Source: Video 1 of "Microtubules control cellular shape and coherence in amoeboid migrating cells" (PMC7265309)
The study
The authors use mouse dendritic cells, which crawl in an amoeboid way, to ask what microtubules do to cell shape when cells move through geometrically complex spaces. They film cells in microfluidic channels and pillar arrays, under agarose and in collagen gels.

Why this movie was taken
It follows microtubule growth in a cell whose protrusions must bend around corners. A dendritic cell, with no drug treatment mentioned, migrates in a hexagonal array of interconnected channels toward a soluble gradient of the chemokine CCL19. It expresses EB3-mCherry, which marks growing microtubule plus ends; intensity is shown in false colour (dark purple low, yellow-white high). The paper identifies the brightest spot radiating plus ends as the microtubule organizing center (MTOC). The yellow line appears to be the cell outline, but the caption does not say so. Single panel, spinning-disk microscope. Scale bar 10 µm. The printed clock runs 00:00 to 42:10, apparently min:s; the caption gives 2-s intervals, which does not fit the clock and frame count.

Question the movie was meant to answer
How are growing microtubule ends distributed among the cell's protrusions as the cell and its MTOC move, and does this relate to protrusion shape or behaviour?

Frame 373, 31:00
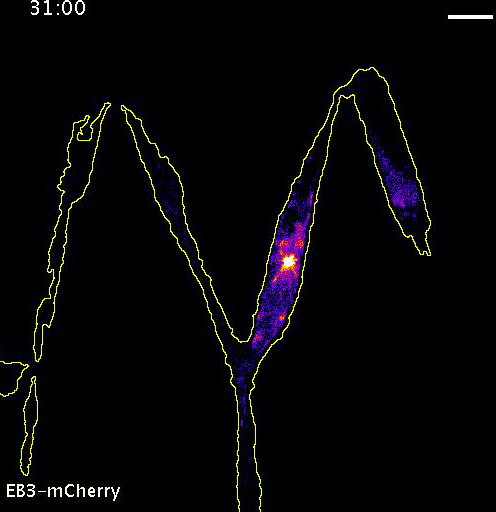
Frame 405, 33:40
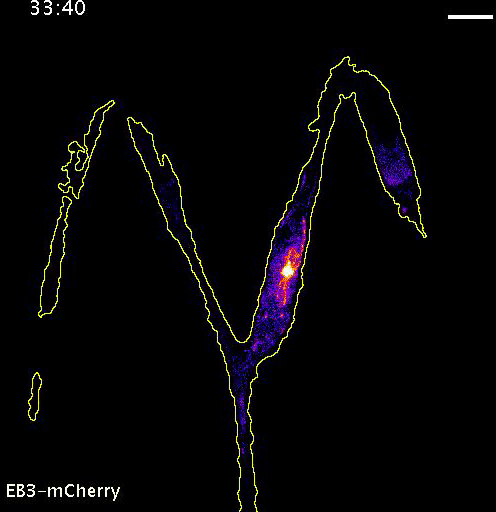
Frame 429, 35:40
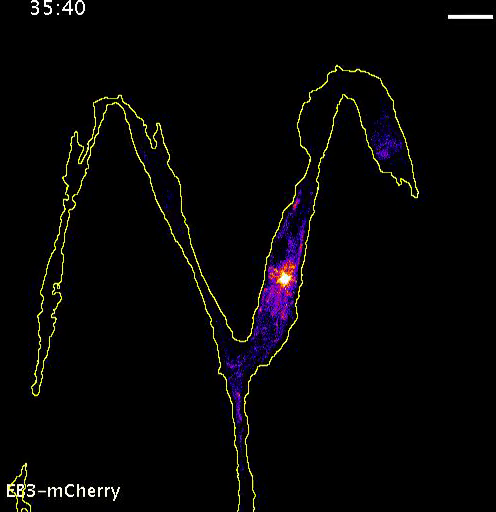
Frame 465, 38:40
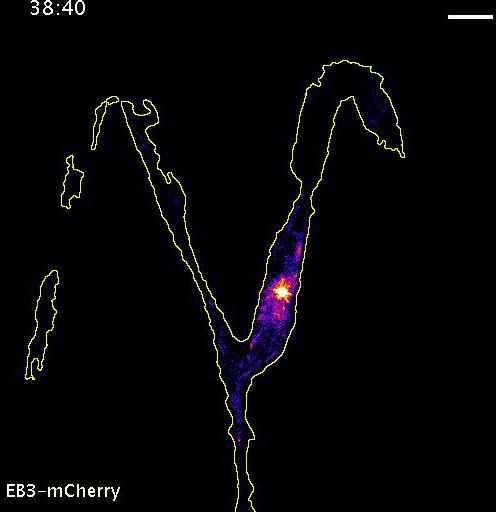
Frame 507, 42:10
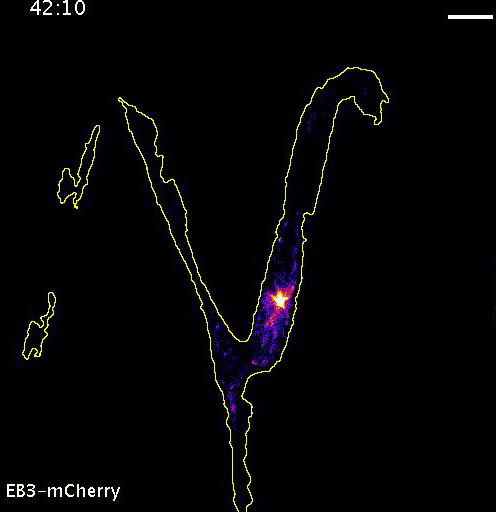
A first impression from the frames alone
A sharp EB3 boundary moves toward the MTOC and shortens its territory, even after the neck widens. Seen: a wide, smooth, EB3-poor column advances while the MTOC moves more slowly, so its front goes from roughly 33 to 20 µm from the MTOC. At 40:55-42:10 the column is wider than the tapered EB3 segment it meets, with a shoulder on the inner wall. EB3 stops there without a gradient. Known: a soluble cytosolic protein should spread through an open connection within minutes. Inference: something separates the two sides, such as the border of a poorly expressing follower cell, a nucleus or giant vacuole plugging the channel, or dense actin excluding microtubules. A follower pushing a leader, or a cell sealing off its own cytoplasm, would each be notable.

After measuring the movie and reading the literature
Dark, blunt cell segment closes on microtubule hub
In one filmed immune cell, a wide segment with almost no visible microtubule-end marker moves round a corner toward the microtubule hub through a very narrow neck, but with one colour channel and a clipped display the film cannot show whether it is a second cell, the nucleus, or the cell's own retracting arm.

The cause cannot be settled: the needed nuclear dye, membrane dye, transfer test and raw data are absent, and this is one arm of one cell.

A dendritic cell has its microtubule hub (MTOC) in one arm of a hexagonal channel array. Past the near corner lies a stretch with almost no displayed EB3, then a lobe that has some. The first reader saw the dark stretch press toward the MTOC behind a sharp boundary.

The motion is real. From frame 406 to 507 the neck travels from 55 to 38 µm along the channel and the MTOC from 27 to 20, so their distance falls from 28 to 18 µm. The neck opens from 2.0 to 4.4 µm, and the column behind it is about 7.2 µm wide. The sharpness is overstated: EB3 declines steadily from the MTOC, and a step at the neck appears in 2 of 5 windows, near a floor clipped to black. The dark stretch was there from frame 1.

The other end is more telling. The lobe shows no MTOC, and comet motion is weak or absent in 3 of 3 windows while 4 of 4 MTOC-arm windows show it. Its visible diffuse EB3 borders a dark stretch in 5 of 5 windows over about 29 minutes, steeply in two and gradually in three. Missing comets alone do not explain that; exclusion, a barrier or thinning is inferred.

Two readings are nearly tied. The cell's own retracting arm gets about 40%: EB3 fades with distance from the MTOC, the lobe lacks a hub, and its rear retracts. Against it, MTOC-arm signal never rises as the lobe fades, and the area beyond the neck stays at 254-292 µm². A separate cell or fragment gets about 37%: the outline is two tips 3-4 µm apart in sampled frames 31-45, and a blunt front and spiky rear move together. Against it, the lobe has no MTOC, its EB3 almost disappears, and the outline's source is unstated. A plugging nucleus or vacuole gets about 15%. Video 7 shows nuclei as EB3 voids under agarose, but its pillar void may be a gap between strands, and channel nuclei look too short.

The paper says these protrusions lose plus ends, and Fig. 1 g shows the neck and bulb without comment. Rupture is described after drug or gene loss. The moving neck was not seen in Video 7, the one other EB3 movie opened. Only the source paper was opened, so absence from print is not established. This is a modest lead.

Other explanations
(1) Separate body abutting the MTOC cell (follower of lower expression, or a fragment), about 37%, nearly tied. FOR: the outline is two closed tips 12-18 px (about 3-4 µm) apart at the apex in the 3 of 9 frames sampled from 31 to 45; the neck is at about 2.0-2.7 µm from 386 to 466; blunt front and spiky rear advance together; area nearly constant; EB3 does not equalise between lobe and column. AGAINST: no MTOC or clear comets in the lobe; the outline touches or is continuous at the apex in other sampled frames; its source is not stated, so the gap may be a threshold gap over a thin tether; EB3 in the supposed follower fades almost completely.
(2) Nucleus or large vacuole plugging the channel within one cell, about 15%. FOR: dark rod with flanking EB3, V7 voids. AGAINST: longer than typical channel nuclei; the pillar void in V7 reads about 55-60, close to its surroundings, so it may be a gap between two cell strands rather than a nucleus; no nuclear dye.
(3) Mainly display clipping or depth, about 8%. FOR: floor clipped to zero, gradual decline near the neck. AGAINST: about 25-fold rise over 6 µm at the lobe edge in frames 91-105.
Bleaching cannot cause the dark stretch, which is there from frame 1, but can contribute to the fading.

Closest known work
PMC7265309 (source, opened; the only paper opened): same movie; reports EB3 plus ends leaving such protrusions, and cell rupture in perturbed cells. Left over here: the blunt EB3-poor column, the narrow neck closing on the MTOC, and the lobe of diffuse EB3 behind it, in one undrugged cell.
PMC13117676 (search abstract only): single-file cell trains in microchannels; makes a follower ordinary; no EB3.
PMC9179490 (search abstract only): centrosome behind the nucleus in Dictyostelium.
PMC6474329 (search abstract only): myosin II in confined dendritic cells.
Nuclear-piston compartments are a recalled lead that search did not return; untested. Absence from print is therefore not established.

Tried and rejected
Duplicate frames: none found. Bleaching as cause of the dark stretch: rejected, present from frame 1. Faint EB3 inside the column: averaging gave values mixed with codec halo round the drawn outline, so the dark lens in a check is not trusted and faint EB3 is not excluded. Second MTOC or comets in the lobe: not clearly found, with the MTOC arm as positive control. Area beyond the neck failed at frames 386-436 (fill leakage) and is used only from 446. The frame runs of disconnected interior in a check overcount, because dilation closes thin necks; the gap was read directly at sampled frames. The V7 pillar void as a proven nucleus: dropped, brightness does not decide it. Literature searches on sealed cytosol, vacuoles and followers gave no direct match.

